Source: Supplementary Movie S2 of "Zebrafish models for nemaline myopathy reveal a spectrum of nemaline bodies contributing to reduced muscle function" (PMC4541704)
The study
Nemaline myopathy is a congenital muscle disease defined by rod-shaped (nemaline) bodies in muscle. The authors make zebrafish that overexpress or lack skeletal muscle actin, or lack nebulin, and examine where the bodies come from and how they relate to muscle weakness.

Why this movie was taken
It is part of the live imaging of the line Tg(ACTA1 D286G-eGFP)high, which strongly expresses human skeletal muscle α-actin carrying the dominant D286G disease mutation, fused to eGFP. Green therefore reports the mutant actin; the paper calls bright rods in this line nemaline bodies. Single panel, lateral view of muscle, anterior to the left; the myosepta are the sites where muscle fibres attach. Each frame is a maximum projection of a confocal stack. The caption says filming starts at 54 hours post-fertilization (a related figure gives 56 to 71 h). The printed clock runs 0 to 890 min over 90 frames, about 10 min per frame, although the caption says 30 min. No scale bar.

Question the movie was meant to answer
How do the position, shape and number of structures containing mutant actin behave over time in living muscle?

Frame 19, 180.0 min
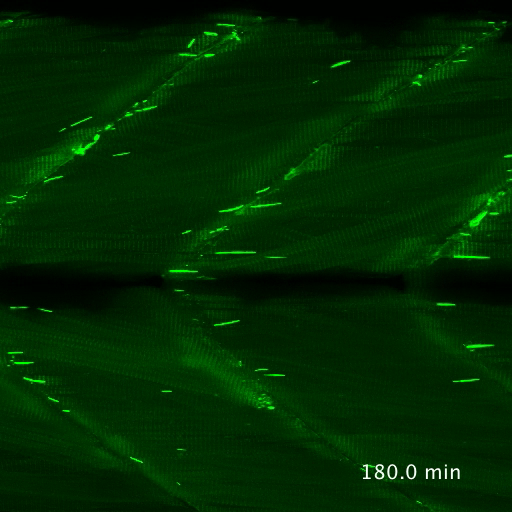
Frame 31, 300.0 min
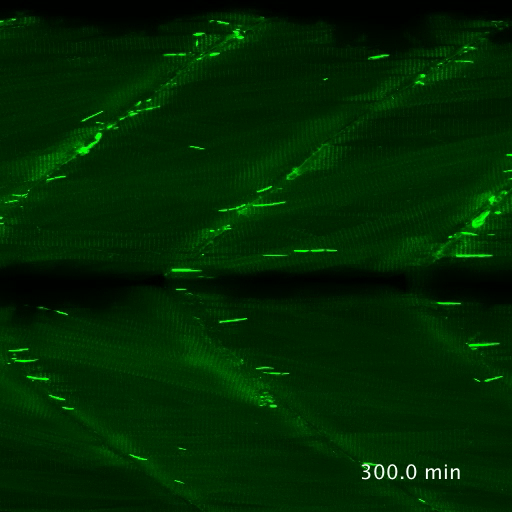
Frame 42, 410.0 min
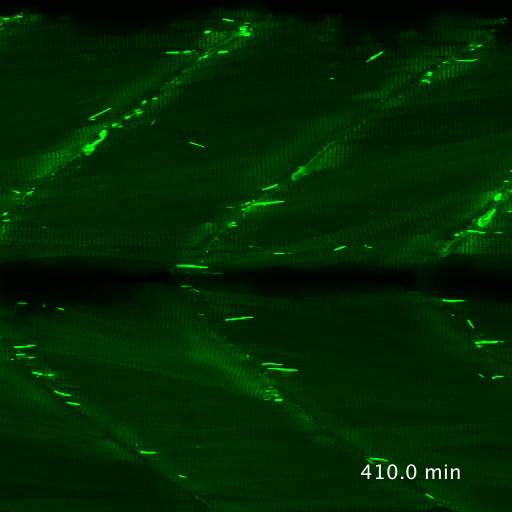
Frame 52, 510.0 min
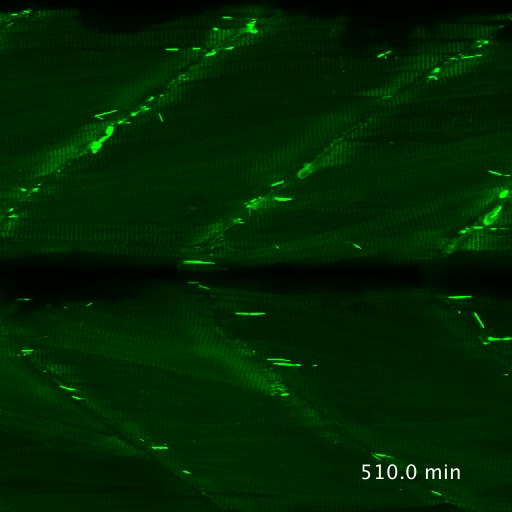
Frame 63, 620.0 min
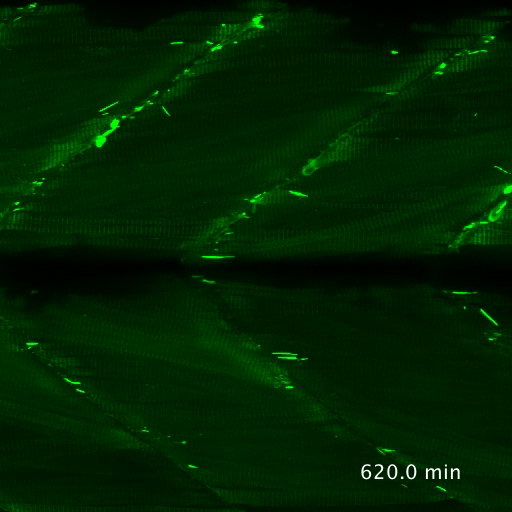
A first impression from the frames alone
Rods often swing off the fibre axis before they are lost. Seen: several dorsal rods that start close to the fibre axis rotate, mostly in the same sense, then shrink or vanish. The thin mid-fibre rod ahead of the middle myoseptum tilts from about 250 to 410 min and is a dot by 480 min. In the next block, the rod just behind the middle myoseptum, the rod near the posterior edge and the last piece of the fragmented rod all tilt between about 500 and 560 min. The first two are gone by 660 min and the piece is gone by about 600 min. Inference: packed myofibrils should hold a rod parallel to the fibre, so tilting may mean that it has lost its lateral attachments or entered a cytoplasmic pocket, as an early step in removal. Alternatively, tissue shear or a tilt in depth could cause both the apparent rotation and the loss. The tilted body behind the anterior dorsal myoseptum survives, so tilt alone is not enough.

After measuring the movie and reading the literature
Some loose rods turn before they vanish
In one living zebrafish with a disease form of muscle actin, some bright rods turn away from their earlier direction before they break up or vanish, but 9 of the 15 rods that were lost had not clearly turned in their last hour, so turning is neither needed nor enough, and it was tied to loss mainly in rods that had also moved.

Fish making D286G actin fill their muscle with bright rods. The reader saw dorsal rods swing off axis before vanishing and proposed that tilting is an early step in removal.

The count does not support a general rule. Of 22 hand-joined rods 15 were lost; 6 of 9 rods that had swung by their last hour were lost, and 9 of 13 that had not. Automatic tracking also gave no clear link, and the reverse when angle was taken from the body axis. Attachment and cytoplasmic pockets cannot be tested here: no z-stack, membrane or Z-disc marker.

The individual swings are real. The mid-fibre rod turns from +10° to -9° as it jumps along the fibre, reaches about -25°, then partly straightens before it collapses to a stub between two frames. The rod behind the middle myoseptum turns after it breaks from its base and collapses about 150 min later. The last fragment flips to -31° and shrinks. The edge rod also turns, but may have left the field. A top rod turns the opposite way. Surrounding tissue mostly hardly rotates.

Counted frame by frame, off-angle rods were lost within 2 h more often (0.42 against 0.15), but not securely once five rods, including those that suggested the idea, were removed. The association is concentrated in rods that had moved: 5 of 5 rods that moved and turned were lost, 4 of 7 that moved without turning, 1 of 4 that turned without moving. Three of those five were among the prompting rods. Swing still adds risk among moved rods, so movement alone does not explain loss; and the low risk of turning in place depends on the movement cut-off. Steep bodies can persist for about five hours or more.

My best reading, at about 45%, is that turning accompanies mobilisation and that rods which come loose are prone to break up. Tilt as a step in its own right remains possible. Some apparent turning may be rods following curved or crossing fibres: striations there show two axes, and fast fibres are helical by 2 dpf.

The source paper already says that rods move, are not tethered, fragment and disappear, and Fig. 3a shows this movie. Figs 1, 2, 5 and S1 are static. I found no mention of orientation and no live rod rotation in my searches. The other movies opened hold no comparable free rods. This is a small extension from one fish.

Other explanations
1. Tilt is itself an early removal step (reader): about 25%, raised after a check. For: per-frame 0.42 v 0.15, within-frame odds ratio 3.1, added risk within moved rods. Against: 9 of 15 lost rods had not swung ≥15° in the median of their last hour (one of them, the last fragment, swung only in its final frames); 6 of 9 v 9 of 13 per rod; steep bodies persist, a ventral one at about -40 to -60° from f38 to f70 (about 5 h) and a dorsal one at about -50° from f43 to f90.
2. Rods follow curved or crossing fibre paths: about 15%, probably contributes. For: two striation axes near the mid-fibre rod, about -24 to -12° and +6 to +12°; fast fibres helical by 2 dpf with angles above 30° anteriorly (PMC12813669). Against: -25 to -31° is at or beyond local axes; some swings are fast with little travel.
3. Tissue shear: about 3%. Against: little local texture rotation, though one window was unresolved.
4. Tilt or exit in depth: about 7%. Against: stable projected length of the mid-fibre rod; losses leave a stub or dot that fades in place. Not excluded rod by rod without z-stacks.
5. Field exit: applies to the posterior-edge rod only, probable there.
6. Chance or selection in a small hand-curated set: about 5% as the whole explanation, and it could inflate every figure above.

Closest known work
Nearest: PMC4541704 (opened), same movie; untethered rods move, fragment, vanish. Left as new: the rotation itself and per-rod fate against rotation and movement.
PMC4257009, tmod4 zebrafish (passages opened): cytoplasmic nemaline-like rods and misoriented thin filaments; no rod tracking in the passages read.
PMC12813669 (opened): helical fast-fibre angles, explains spread of axes; no rods.
PMC3235150, PMC2657152, PMC1779783, PMC6068151: search abstracts only; no live rotation mentioned there.

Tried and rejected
Automatic tracking (69 tracks): no clear swing-loss link (2 h 0.25 v 0.16, CI -0.02 to 0.24); angle from the body axis gave the reverse (0.11-0.15 tilted v 0.20-0.24; some CIs exclude 0). Given less weight because tracks broke at long jumps, so moves counted as losses: '25' and '57' reappeared as '79' and '110' 27-42 px away. This remains evidence against.
Excluding the five rods: swing effect CI includes 0. Per-rod comparison: no swing effect. Claim 'turning in place carries no added risk' from my first draft withdrawn as too strong: 8-12 px cut-offs support it, 20 px does not.
Striation axis bimodal, so no single fibre axis; each rod's own early angle used. Time alone does not create the association. Dimming cannot make one-frame losses.
Not possible: z-position, fibre membrane, Z-disc marker, second fish.

